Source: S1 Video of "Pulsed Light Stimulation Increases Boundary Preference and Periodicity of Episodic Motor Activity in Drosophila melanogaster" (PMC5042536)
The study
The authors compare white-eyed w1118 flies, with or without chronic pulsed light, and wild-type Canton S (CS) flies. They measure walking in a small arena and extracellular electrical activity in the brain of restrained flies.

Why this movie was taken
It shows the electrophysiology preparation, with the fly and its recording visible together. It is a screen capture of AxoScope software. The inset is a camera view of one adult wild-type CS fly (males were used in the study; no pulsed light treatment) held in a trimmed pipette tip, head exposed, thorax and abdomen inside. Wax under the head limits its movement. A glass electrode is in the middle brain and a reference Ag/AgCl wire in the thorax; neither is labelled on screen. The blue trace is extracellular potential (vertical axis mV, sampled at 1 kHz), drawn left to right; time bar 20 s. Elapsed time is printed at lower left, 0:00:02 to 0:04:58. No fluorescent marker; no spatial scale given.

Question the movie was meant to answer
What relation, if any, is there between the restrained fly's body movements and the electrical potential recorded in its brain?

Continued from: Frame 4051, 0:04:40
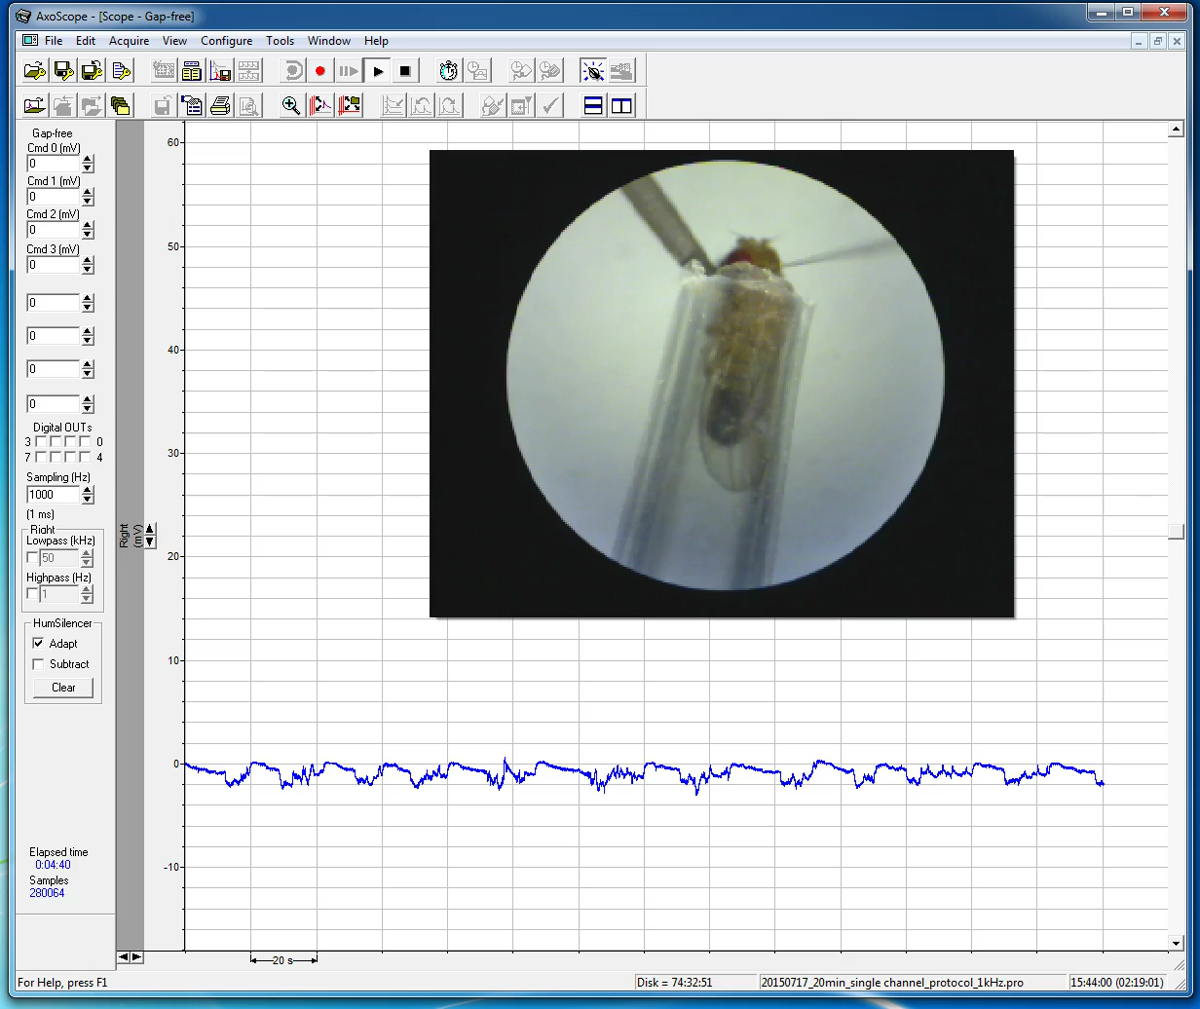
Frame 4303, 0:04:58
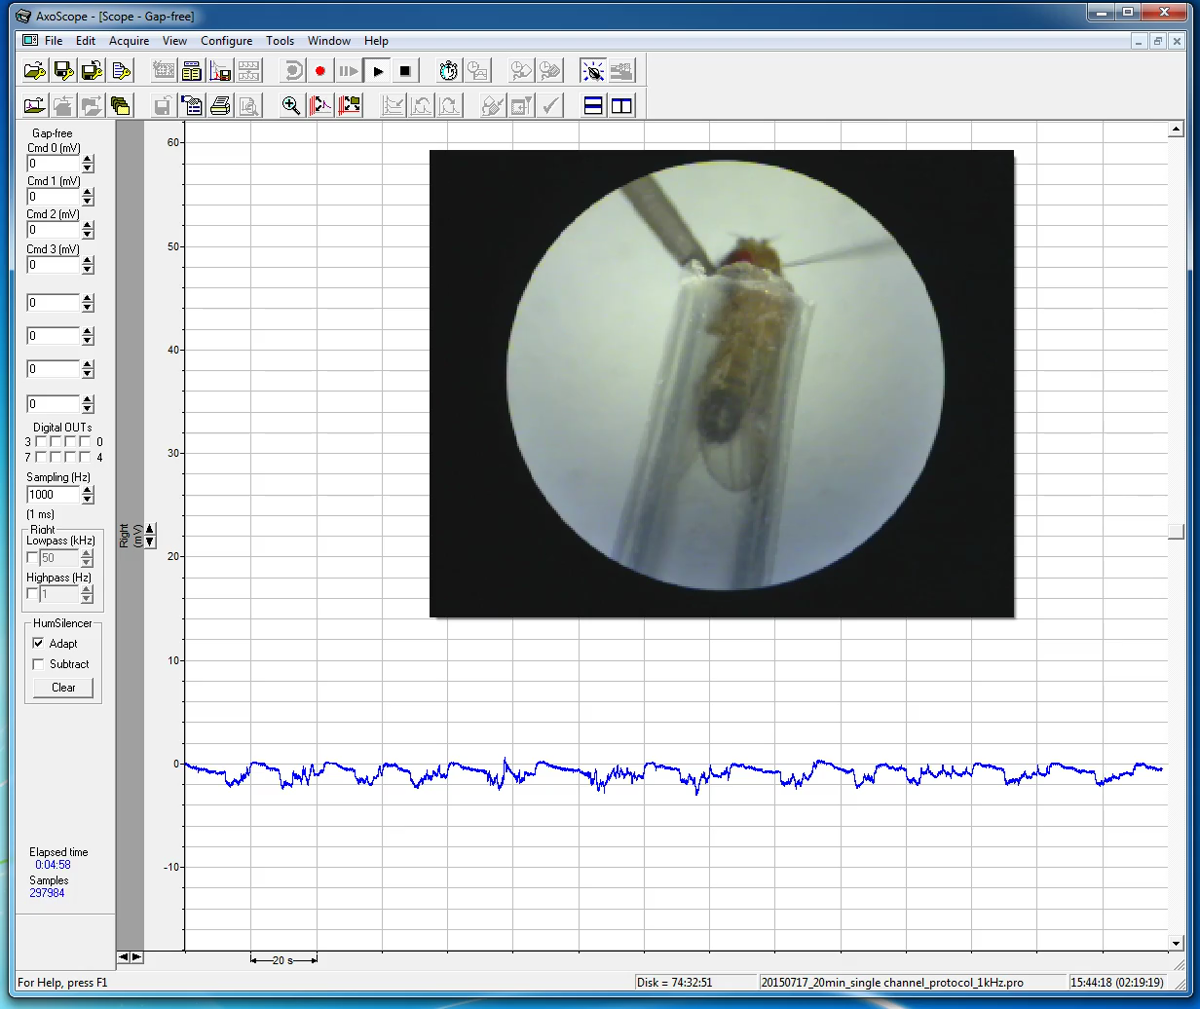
The fly completes its twelfth active episode and returns to rest as the recording ends. From 280 to about 286 s the potential climbs jaggedly from −2 to about −1 mV while the extended abdomen shifts, shortens and turns until its rounded end shows. From 286 to 289 s the fly is still with its abdomen short, and the potential stays near −0.9 mV; at about 290 s the abdomen lengthens slightly as the potential returns to 0. Fly and trace then stay quiet through 298 s as another smooth sag begins, reaching about −0.5 mV. The head capsule stays fixed.

Twelve episodes in five minutes, about one every 24 s, show visible struggling confined to the negative, jagged phases and a still body in the smooth ones. A brain state that alternates between rest and motor drive, with sensory return from the body, is a likely explanation, and antennal movement in several bouts shows that head motor output joins in. Thoracic muscle currents at the reference wire and transient electrode tugging are not excluded. Movement was never seen before the fall, and around 52, 122–124 and 278 s the fall began while the body was still, but only by a view or so, so this movie supports coupling without showing that the brain leads.

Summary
The restrained fly alternates between rest and struggling, and its recorded brain potential alternates with it. Descending neurons carry brain commands to thoracic motor circuits, which drive legs and abdomen, and sensory signals ascend in return. The electrode sums currents from many cells against a thoracic reference, so muscle currents may contribute.

In rests of 8–16 s the body is still while the potential sags smoothly from about 0 to between −0.4 and −1 mV. The potential then falls within about a second or two, usually to about −2 mV, stays jagged for roughly 8–20 s and returns abruptly to near 0.

Twelve such episodes occurred, with drops near 12, 28, 52, 69, 92, 124, 151, 182, 204, 220, 250 and 278 s. Abdominal swings, straightening and probable leg movements ran through every one, and the antennae moved in most while the head capsule stayed fixed. The deepest trough, about −3 mV, came at 156 s. The fly was resting again when recording ended at 298 s.

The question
The movie answers partly. Body movement and brain potential are tightly associated: all twelve bouts of movement coincide with a negative, jagged phase, and the body is still through the smooth phases between them. Clear examples are rest then onset at 0:47–0:52 and 1:22–1:33, continuous movement at 1:09–1:21 and 4:10–4:20, rapid reversals within one negative state at 2:06–2:12, and rest at 2:49–2:55 and 4:52–4:58.

The match is not perfect at the end of a bout. Before several returns to 0, as at 2:18–2:20, 4:20–4:24 and 4:46–4:49, the fly lies almost still with a shortened abdomen at about −1 mV, and the abdomen lengthens as the potential recovers.

Order and cause remain open. The fall and the first movement usually appear in the same view, about half a second long; near 0:52, 2:02–2:04 and 4:38 the fall began in a still body, and movement was never seen first. The trace is drawn in half-second steps and the camera delay is unknown. In walking flies, calcium activity in most brain regions starts at or after movement onset and in a few regions before it [PMC10168698], so command and feedback could both contribute. Thoracic muscle currents and electrode tugging are not excluded, and this is one fly.

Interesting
1. A smooth sag precedes every drop while the body looks still. It goes deeper in longer rests, to about −0.8 mV or lower after 15–16 s against about −0.5 mV after 8–10 s, so the drop does not wait for a fixed level. Slow ionic change, drift back after a bout, or building neural activity could cause it. I am confident of the pattern, not of its cause; the first sag could include electrode settling. Imaging neuronal calcium and measuring extracellular potassium during rest would test this.

2. Drops recur every 16–32 s without steady slowing. An internal oscillator, or arousal shaped by restraint and feedback, could set this; so could a breathing-related cycle. Irregular recurrence is clear, its source is a guess. Longer recordings with CO2 measurement, and with leg and abdominal feedback silenced, could separate these.

3. The potential seems to follow an active state rather than displacement: at 2:07 opposite postures share one negative level, and a still but shortened abdomen can keep the potential negative. Held muscle contraction would explain the second case as well as persistent brain activity would. I am moderately sure of the pattern. Recording thoracic and abdominal muscle simultaneously, moving the reference outside the thorax, and blocking motor output while the brain stays active would show whether the signal is neural.

